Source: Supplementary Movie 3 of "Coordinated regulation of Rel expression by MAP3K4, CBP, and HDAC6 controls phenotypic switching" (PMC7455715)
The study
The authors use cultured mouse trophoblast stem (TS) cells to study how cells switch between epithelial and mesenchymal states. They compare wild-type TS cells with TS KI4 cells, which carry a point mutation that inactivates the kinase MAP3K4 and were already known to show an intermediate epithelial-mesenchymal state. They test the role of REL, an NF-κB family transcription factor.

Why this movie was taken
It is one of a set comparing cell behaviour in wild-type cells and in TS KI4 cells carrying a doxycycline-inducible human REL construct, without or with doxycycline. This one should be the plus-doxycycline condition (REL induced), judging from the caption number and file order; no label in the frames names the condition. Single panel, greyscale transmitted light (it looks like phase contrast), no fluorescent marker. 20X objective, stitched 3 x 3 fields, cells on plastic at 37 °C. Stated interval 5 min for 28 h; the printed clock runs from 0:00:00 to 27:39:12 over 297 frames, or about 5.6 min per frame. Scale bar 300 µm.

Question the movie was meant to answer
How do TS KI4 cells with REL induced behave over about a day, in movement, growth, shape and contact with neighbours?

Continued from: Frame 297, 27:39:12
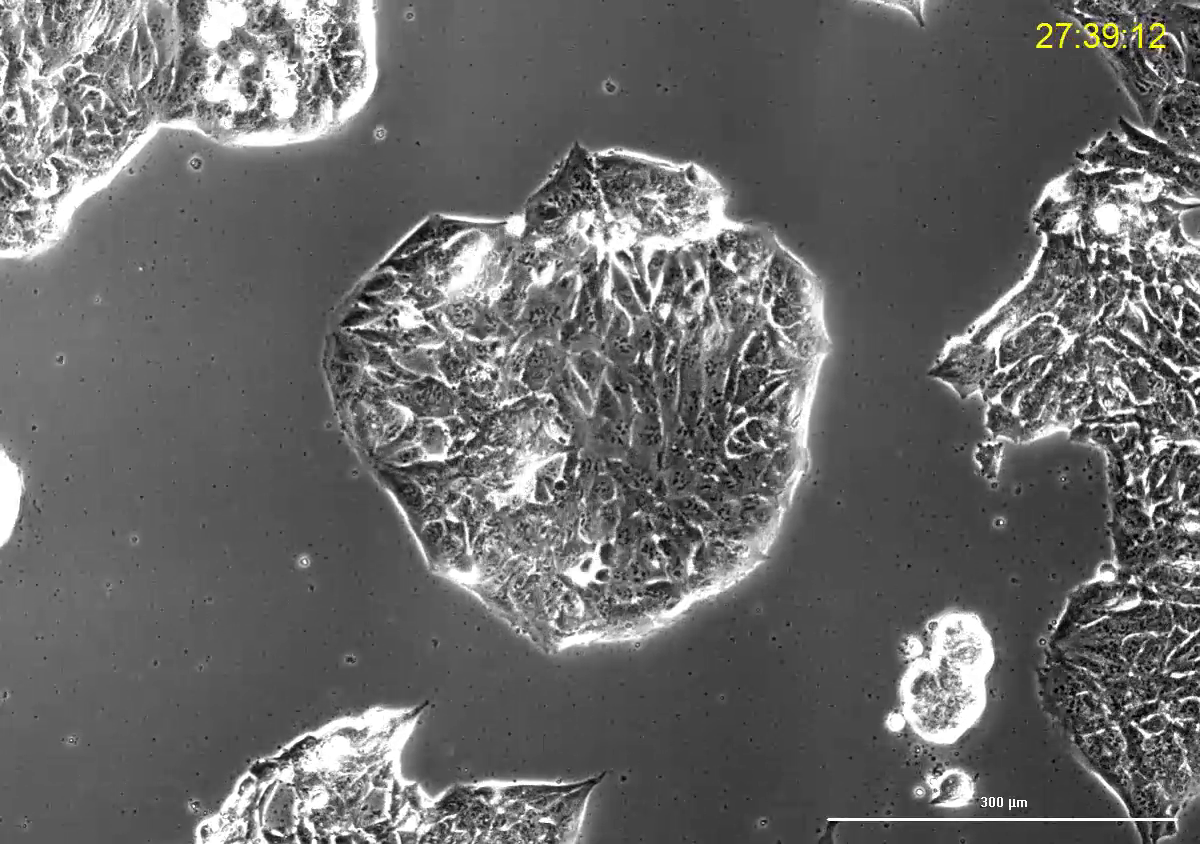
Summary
These trophoblast stem cells behave as cohesive but internally fluid sheets. Their junctions probably let neighbours rearrange without separating, while grip on the plastic and actomyosin tension compete along free edges, producing smooth arcs, corners and spikes that come and go. The central island spreads steadily, from about 58,000 to 142,000 µm² including the cluster that joins it, until about 17:40; its outline then stays constant for the last ten hours.

Contact leads to joining. The upper-left islands share one smooth edge by 7:37, a small cluster attaches to the central island at about 6:46-7:03 but keeps a visible seam, and the right-hand islands meet at about 9:37 and form one sheet. Inside the central island, cells repeatedly form and dissolve rosettes. Division goes on throughout: an isolated cell divides at 7:15-7:54, and inside the sheet cells round, split and respread within about an hour, most clearly at the rosette's centre at 18:12-19:08 and on the right at 15:46-17:20. The dark, bright-rimmed profiles near the right margin at 26:13-27:09 fit the same process.

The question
The cells grow in joined islands, rearrange vigorously inside them and expand for about 18 h; none is clearly seen leaving an island to migrate alone. Shapes are mixed, with compact and elongated cells side by side, and contacts between neighbours hold and spread to new islands. Pointed corners and the upper-right strand show that some mesenchymal-like behaviour remains, but the strand is drawn against the right-hand sheet by 14:24.

The legend identifies this as REL-induced. In the companion uninduced movie, spindle cells lie apart and island edges are spiky; margins there advance at about 2-3 µm/h but also retract at about 2 µm/h, against 0.5-0.8 µm/h of retraction here. Wild-type islands are smooth-edged and fuse as these do. REL-induced cells therefore look closer to wild type in cohesion and edge stability, in line with the authors' legend that REL reduces motility. Each condition is one field with different starting islands, and junctions are unlabelled, so the cause is supported, not proven, here.

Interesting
1. Expansion stalls after about 18 h in the central island although cells still divide, and the small oval enlarges by about 40% to 16:30, then shrinks slightly into two compact lobes. Wild-type islands in the companion movie keep spreading to 28 h, roughly sevenfold overall. Spreading may depend on island size, edge tension, medium or incomplete return to the wild-type state. I am sure of the pattern, not its cause. Tracking many islands with a division reporter, with and without fresh medium or myosin inhibition, would test it.

2. Cells repeatedly converge on flat rosettes (7:37, 11:44, 19:58). Similar radial patterns appear in the wild-type movie, so they are not special to REL. They could be mechanical foci, sites where one broad cell organises neighbours, or early polarity; the broad cell at one centre divides, and the rows reform around it. Live membrane, nuclear and myosin markers, with laser cuts at the centre, would separate these.

3. One round outline with a nucleus inside persists from before 11:44 to about 17:27, far longer than a mitosis. It could be a cell held within a neighbour, since other epithelial cells can engulf one another (entosis, PMC5505699), or a cell lying on top of the sheet. I have low confidence in either. Confocal imaging with mosaic membrane labels would decide.

